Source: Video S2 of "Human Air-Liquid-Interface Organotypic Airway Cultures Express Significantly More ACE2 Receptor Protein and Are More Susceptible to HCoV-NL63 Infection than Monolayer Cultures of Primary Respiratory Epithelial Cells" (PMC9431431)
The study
The authors compare how human coronavirus NL63 infects three cultures: a monkey kidney cell line (LLC-MK2), monolayers of primary human bronchial/tracheal epithelial cells, and the same human cells grown at an air-liquid interface for about 28 days to form a differentiated airway-like epithelium with cilia.

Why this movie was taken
It is the uninfected control for cilia motility. The air-liquid-interface culture was mock-inoculated on its apical side with culture medium only. No fluorescent marker is described for the movie; the frames look like transmitted light, grey, single panel. Cultures were observed on an inverted microscope every 24 h up to 96 h after inoculation; the time point of this movie, frame interval and scale are not stated. No clock or scale bar is visible in the frames supplied.

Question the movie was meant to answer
What does cilia motility look like in a mock-inoculated culture, as a reference for the virus-inoculated one?

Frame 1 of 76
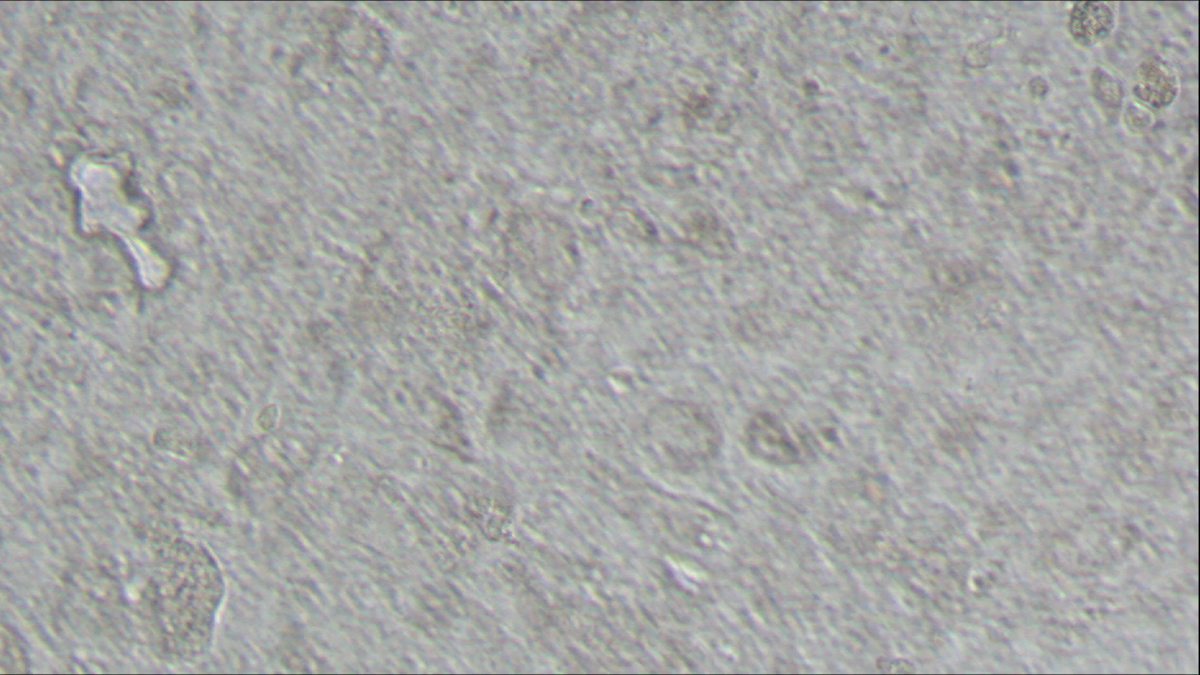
This airway-like epithelium is built from basal cells resting on a support, mucus-secreting cells, and ciliated cells whose apical faces each carry, in airway epithelium generally, a couple of hundred motile cilia. In each cilium, dynein motors spend ATP to slide microtubule doublets past one another, and the sliding is converted into bending, typically around ten beats per second. Neighbouring cilia coupled through the surface fluid beat slightly out of phase and push mucus along. Work on NL63 shows that it enters through ACE2, which in airway epithelium is found largely on ciliated cells, so infection could stop the beat. This culture received medium alone and sets the baseline.

The epithelium appears as a nearly continuous sheet, with cell borders hard to make out in transmitted light. A fine, obliquely aligned grain covers much of it, which may partly reflect ciliary tufts, although cells and support stacked in the light path could produce it too. Several rounded, granular bodies are probably shed cells or cells bulging from the sheet, as expected from normal turnover, and the bright lobed patch may be a small gap or trapped mucus or fluid. A still cannot show beating; the test is whether local texture flickers while cell bodies stay put.

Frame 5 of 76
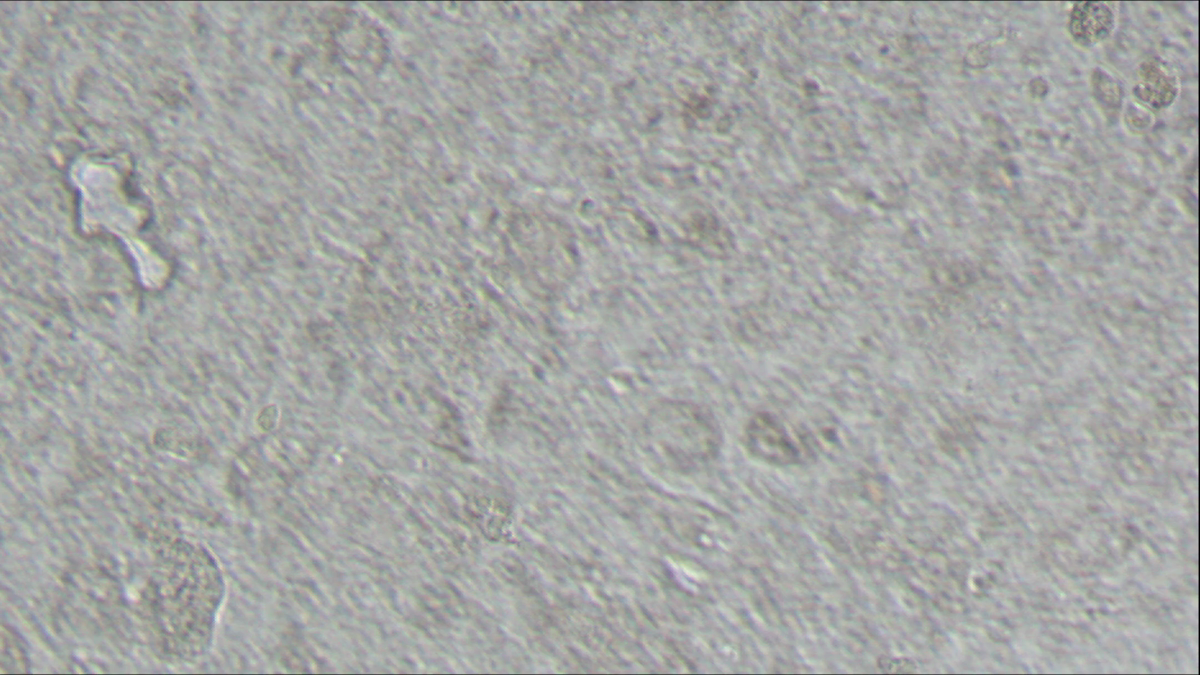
Ciliated cells are already beating in many separate patches of the sheet. In these places the fine texture changes by roughly two to three times as much, from image to image, as it does over the rest of the epithelium, while the rounded granular cells, the faint cell outlines and the bright lobed patch keep their place and shape. The finely speckled patch near the middle is one site: its pattern of dark and light grains reverses within these frames. A lone, cell-sized patch beyond it does the same. Such local reversal over a stationary cell is what cilia bending about anchored bases should produce.

Most of the oblique grain keeps its pattern, so it probably comes from fixed structure in the cells or their support rather than from ciliary tufts. Single shafts are not resolved, and the frame interval is unknown, so no beat rate can be given.

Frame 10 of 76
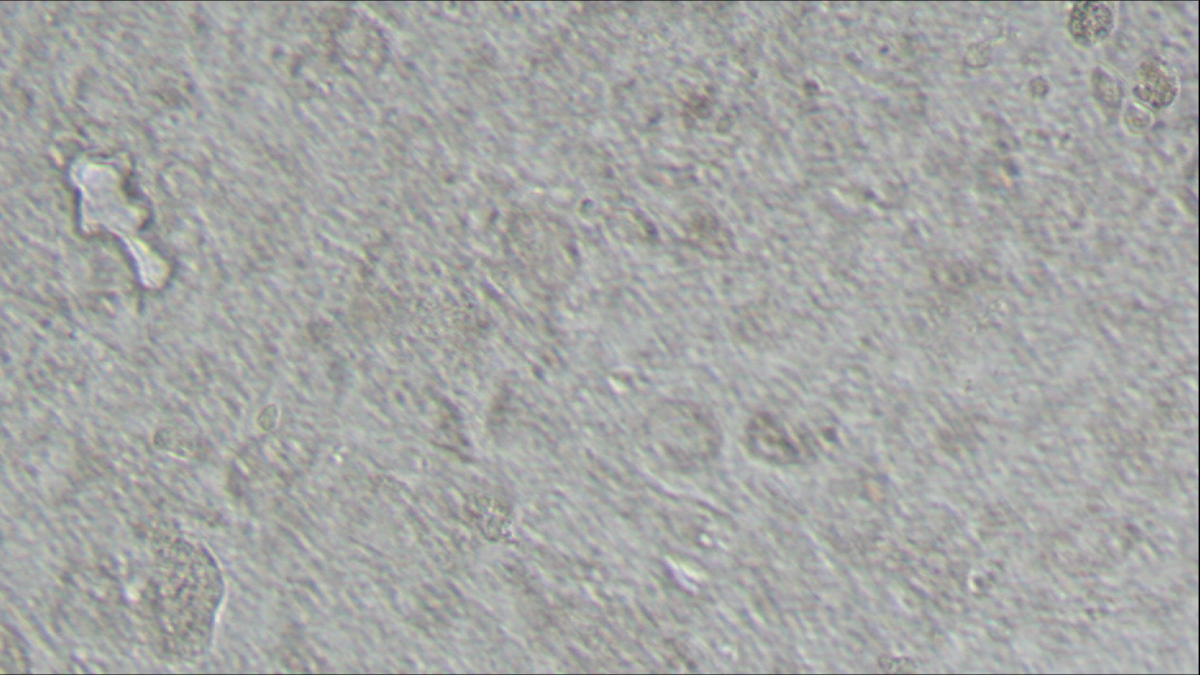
The ciliated patches keep beating, and the speckled patch now shows a movement out and back: its grains shift to an opposite pattern and then return close to the one they started with. Cilia bending back and forth on an anchored apical surface explain this well, since the dark, fixed cell features just below hold their shape. The lone cell-sized patch beyond it moves more slowly and passes through only about half a cycle, so neighbouring groups of cilia do not share one rhythm.

The large rounded granular cells and the edges of the bright lobed patch stay in register, so the sheet shows no cell migration or shedding, and nothing is visibly carried along its surface. That does not rule out mucus transport, because these bodies may be attached to or embedded in the sheet, and clear fluid could move without showing.

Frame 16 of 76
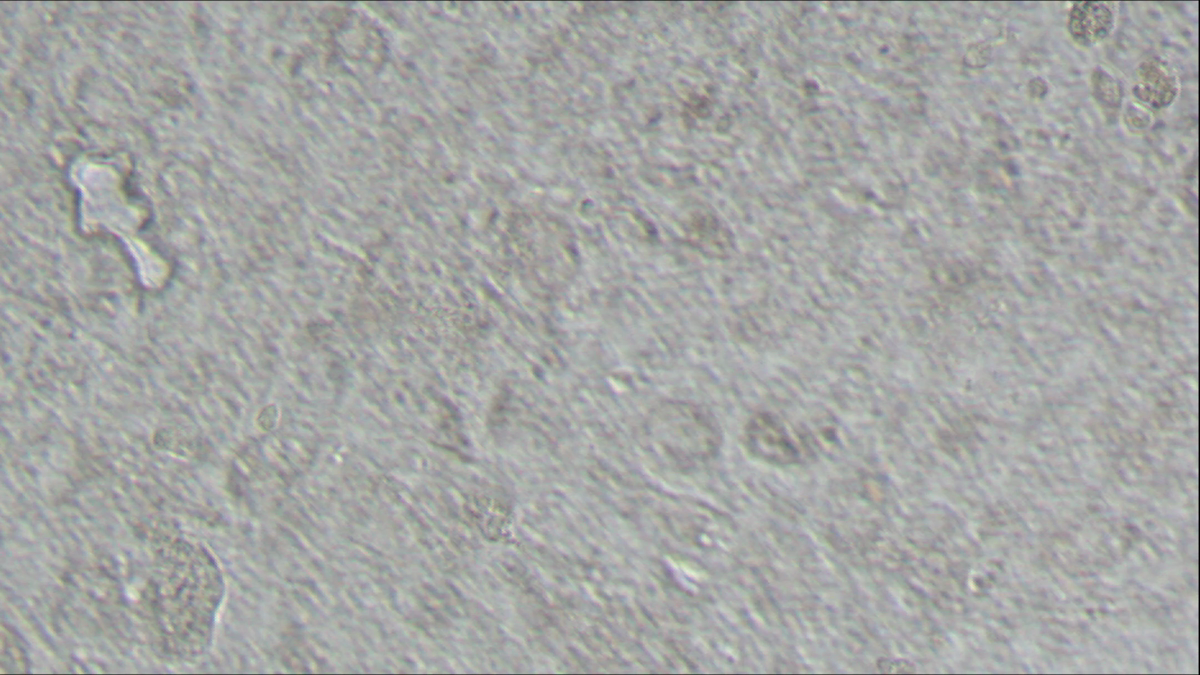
The cilia in the lone cell-sized patch complete one full cycle here: its grain reverses, returns near frame 15 and starts to reverse again. Farther out, beyond the clustered granular body, another patch is caught in a different part of its cycle; its oblique dark band is darkest and most kinked near frames 10 to 12, then straightens by frame 14. Two patches moving this differently in the same images cannot both be following focus or lighting, so each probably reflects its own group of cilia.

The rounded granular cells, the small oval body beside them and the dark cell features below the speckled patch keep their places to within a small fraction of their width. Bodies lying loose above beating cilia would be expected to drift, so they are probably held by the sheet or by mucus, or lie where little force reaches them. Cycles can be counted in frames but not converted to beats per second, because the frame rate is not stated.

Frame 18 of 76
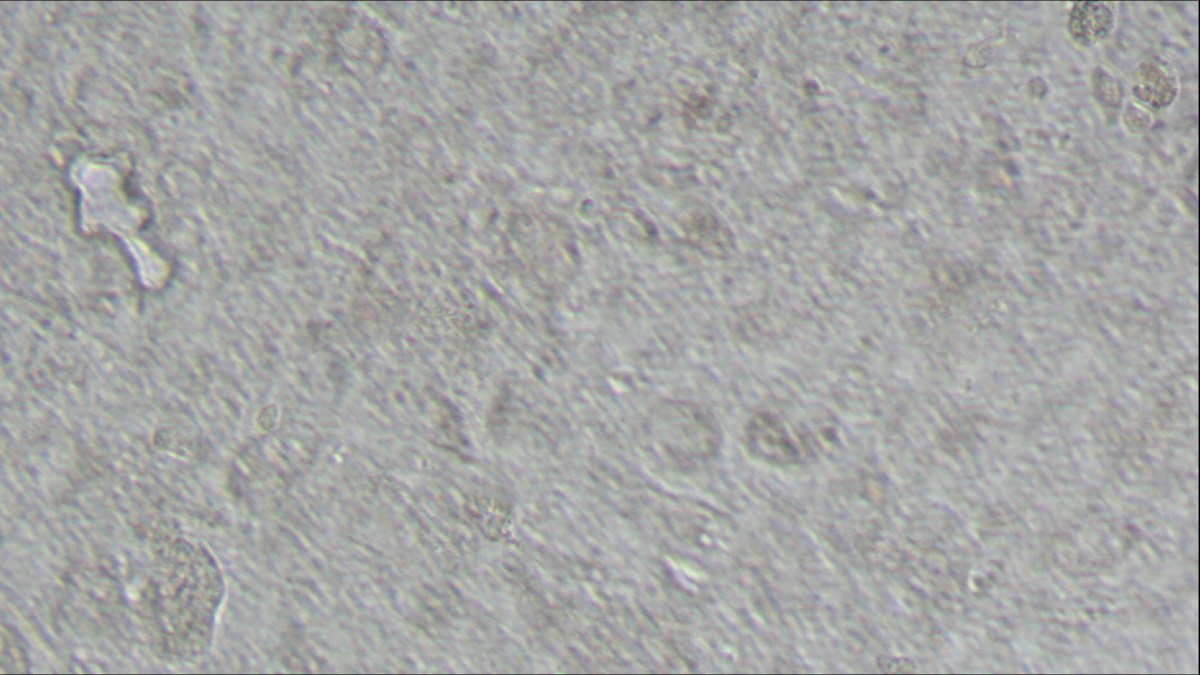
The cilia continue to beat through this very short stretch, which holds only one new image because the file repeats some frames. Even in that single step, the patch beside the speckled one and several others change two to three times as much as the quiet sheet around them, while the lone cell-sized patch and the outer patch beyond the clustered body change only partly, as they would in a slower part of their cycles.

The coarse dark spots beside the speckled patch, the clustered granular body and the rounded cells hold position, so the moving structures sit above or at the surface of cells whose bodies and junctions stay anchored. One step cannot show a stroke out and back, but it continues the local movement already seen. The baseline so far is an intact sheet with beating confined to separate patches.

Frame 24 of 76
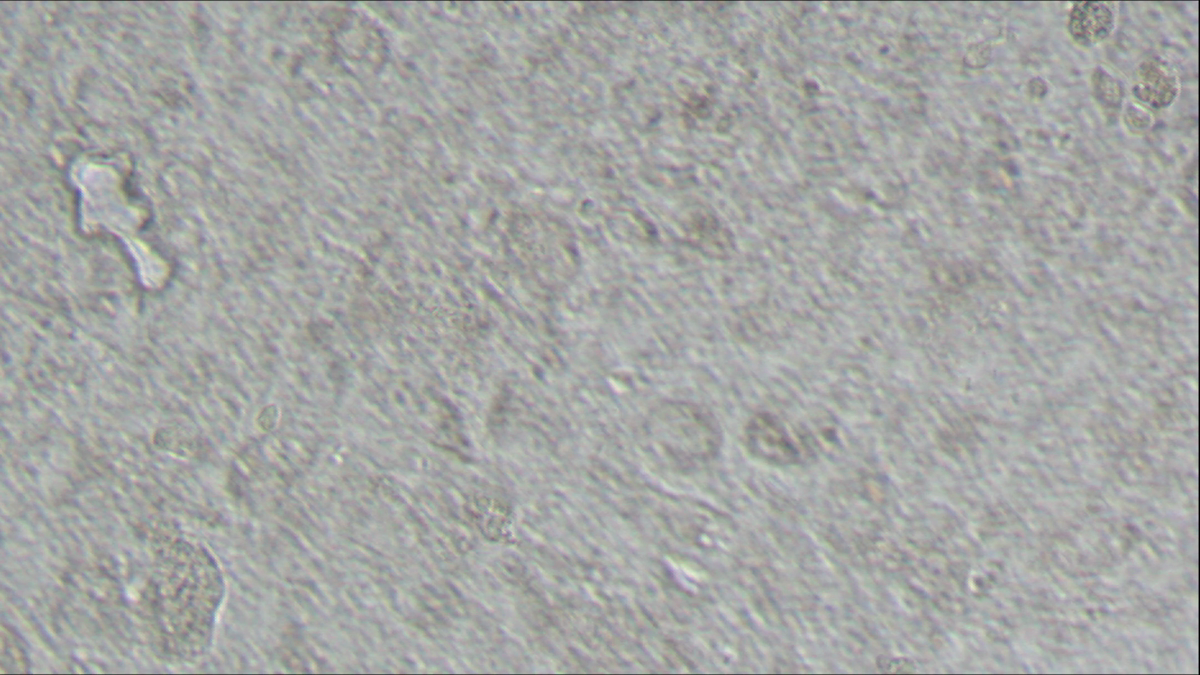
Several groups of cilia go through a complete cycle over these six intervals. The lone cell-sized patch reverses its grain near frames 20 to 22 and comes back by frame 24, and the patch nearest the bright lobed area also returns to nearly the pattern it began with. In the outer patch beyond the clustered granular body, the oblique band kinks and darkens again at frames 20 to 23, about ten frames after it last did so, then straightens. A movement that leaves and returns repeatedly in one place is the expected signature of a beating ciliary tuft.

The rounded granular cells, the dark cell features and the clustered granular body stay fixed, so the sheet remains anchored and nothing is visibly shed or carried across it. The uninfected culture therefore does show motile cilia, although single shafts remain unresolved and the rate in beats per second is unknown.

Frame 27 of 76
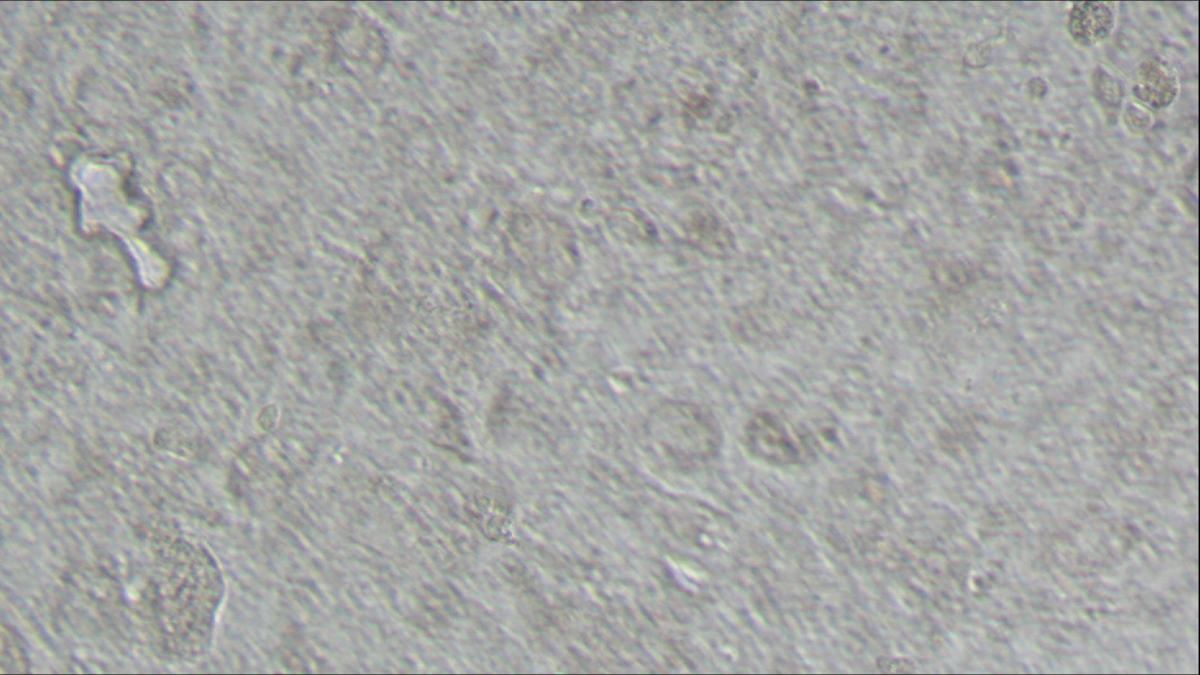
The ciliary patches are caught in different parts of their cycles over these three intervals. The grains of the speckled patch, the lone cell-sized patch and the patch nearest the lobed area all end in roughly the opposite arrangement from the start, while the outer patch beyond the clustered granular body stays in its straighter, quieter phase. The change in the speckled patch is well above what the fixed sheet shows between frames, so it is not ordinary flicker.

The rounded granular cells, the paired dark features and the clustered granular body keep their outlines and spacing, which places the movement in the ciliary layer rather than in the cells' bodies. No wave crosses the quiet sheet between patches. This fits ciliated cells in small groups separated by non-ciliated cells, so that each group beats largely by itself.

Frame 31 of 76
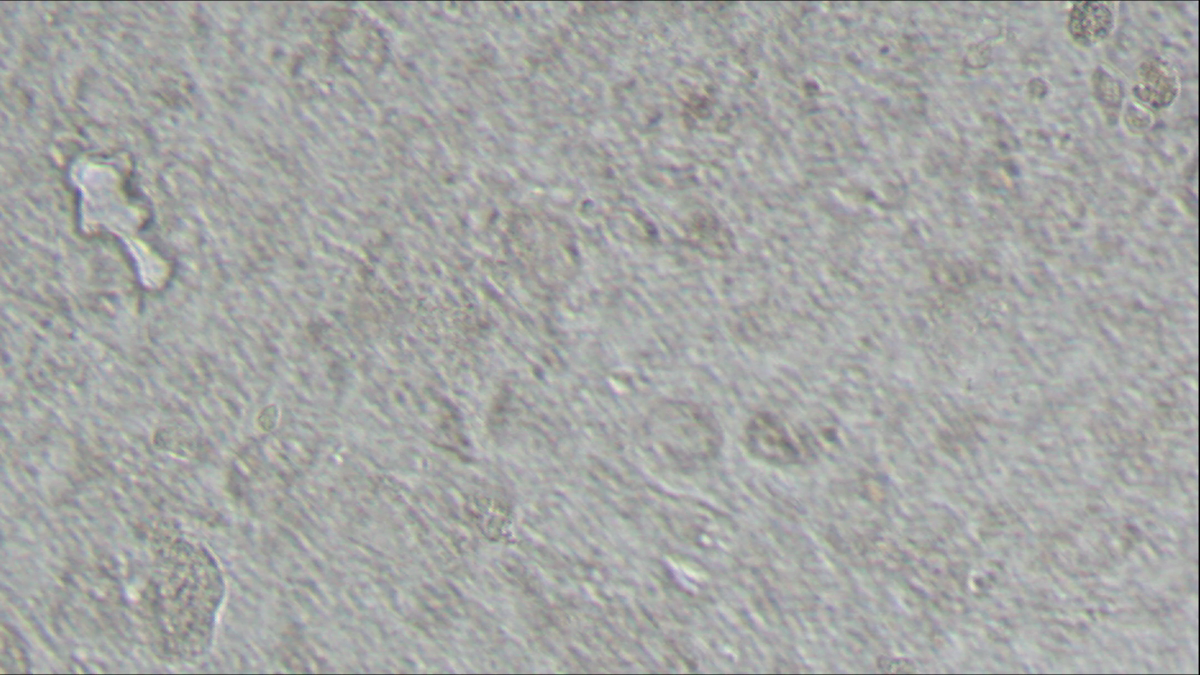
Beating is not confined to the speckled patch: the texture beside the clustered granular body also belongs to a large, active ciliated area. Its grains rearrange from image to image about twice as much as the fixed sheet, while the clustered body itself keeps its place. The lone cell-sized patch and the patch nearest the lobed area each reverse their pattern between frames 29 and 30, whereas another patch near the lobed one changes gradually over the whole stretch. These cells therefore run at different paces within the same few frames.

The rounded granular cells, the paired dark features and the bright lobed patch stay in register, so the cells remain anchored and nothing loose is carried over them. Finding activity in several places does not weaken the reading of the speckled patch; it shows that motile ciliated cells are distributed across this uninfected sheet in islands.

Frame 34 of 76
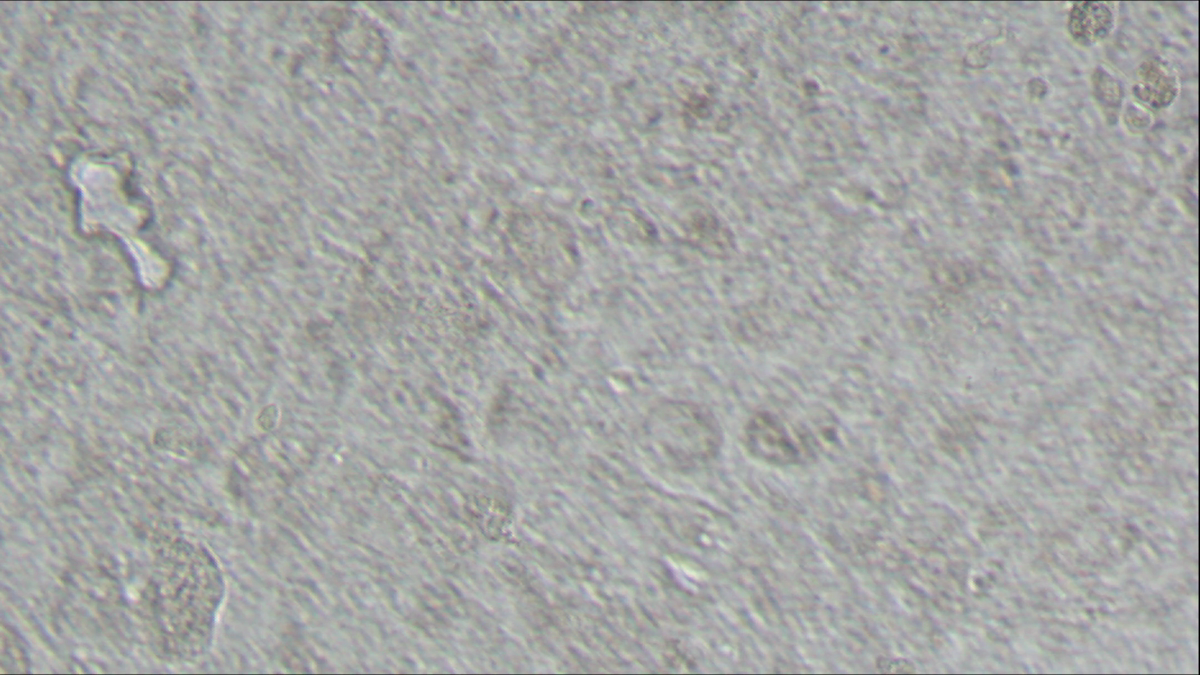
In the outer patch beyond the clustered granular body, the cilia enter the active part of their cycle again: the oblique band kinks and darkens between frames 31 and 33, about twelve frames after the previous time. The lone cell-sized patch meanwhile reverses to its opposite pattern. The rounded granular cells, the paired dark features and the clustered granular body keep their positions.

The bright lobed patch keeps its exact outline. If it is a gap, the bordering cells are neither closing nor widening it here, though epithelial cells generally crawl over minutes to hours, so a short recording would not show repair. If it is trapped mucus or fluid, nothing is visibly pulling or deforming it. It lies outside the beating patches, with still epithelium between, so its steadiness is unsurprising and says little about how strongly the cilia elsewhere beat.

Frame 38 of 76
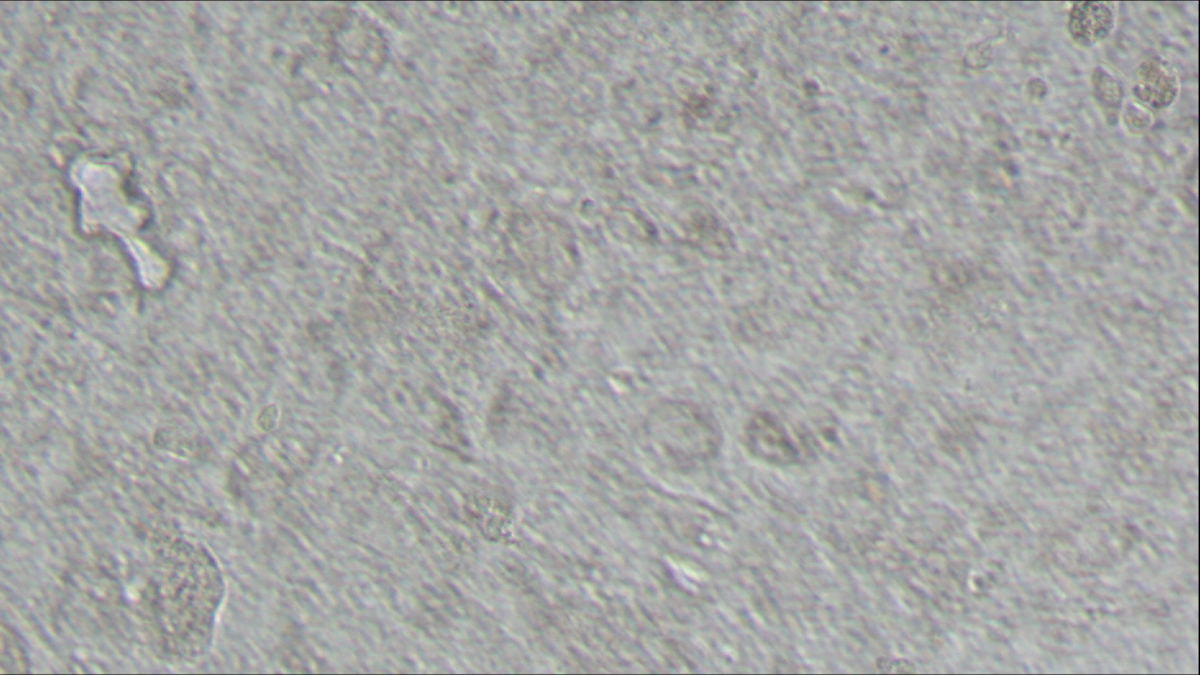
The cilia of the outer patch relax through the rest of their cycle, and its kinked dark band is straight again by frame 38. The patch nearest the lobed area holds one pattern and then flips sharply between frames 37 and 38, while the lone cell-sized patch swings from one extreme to the other by frame 37. The rounded granular cells, the paired dark features, the clustered granular body and the bright lobed patch keep their places, so the sheet stays anchored and nothing is carried over it.

Halfway through the movie, the uninfected culture shows persistent ciliary motility in separate islands, each with its own timing. Single shafts still cannot be followed, perhaps because the cilia are seen nearly end-on or blur within an exposure, so the evidence is the repeated local cycle rather than a traced stroke. The beat rate remains unmeasured because the frame rate is not given.

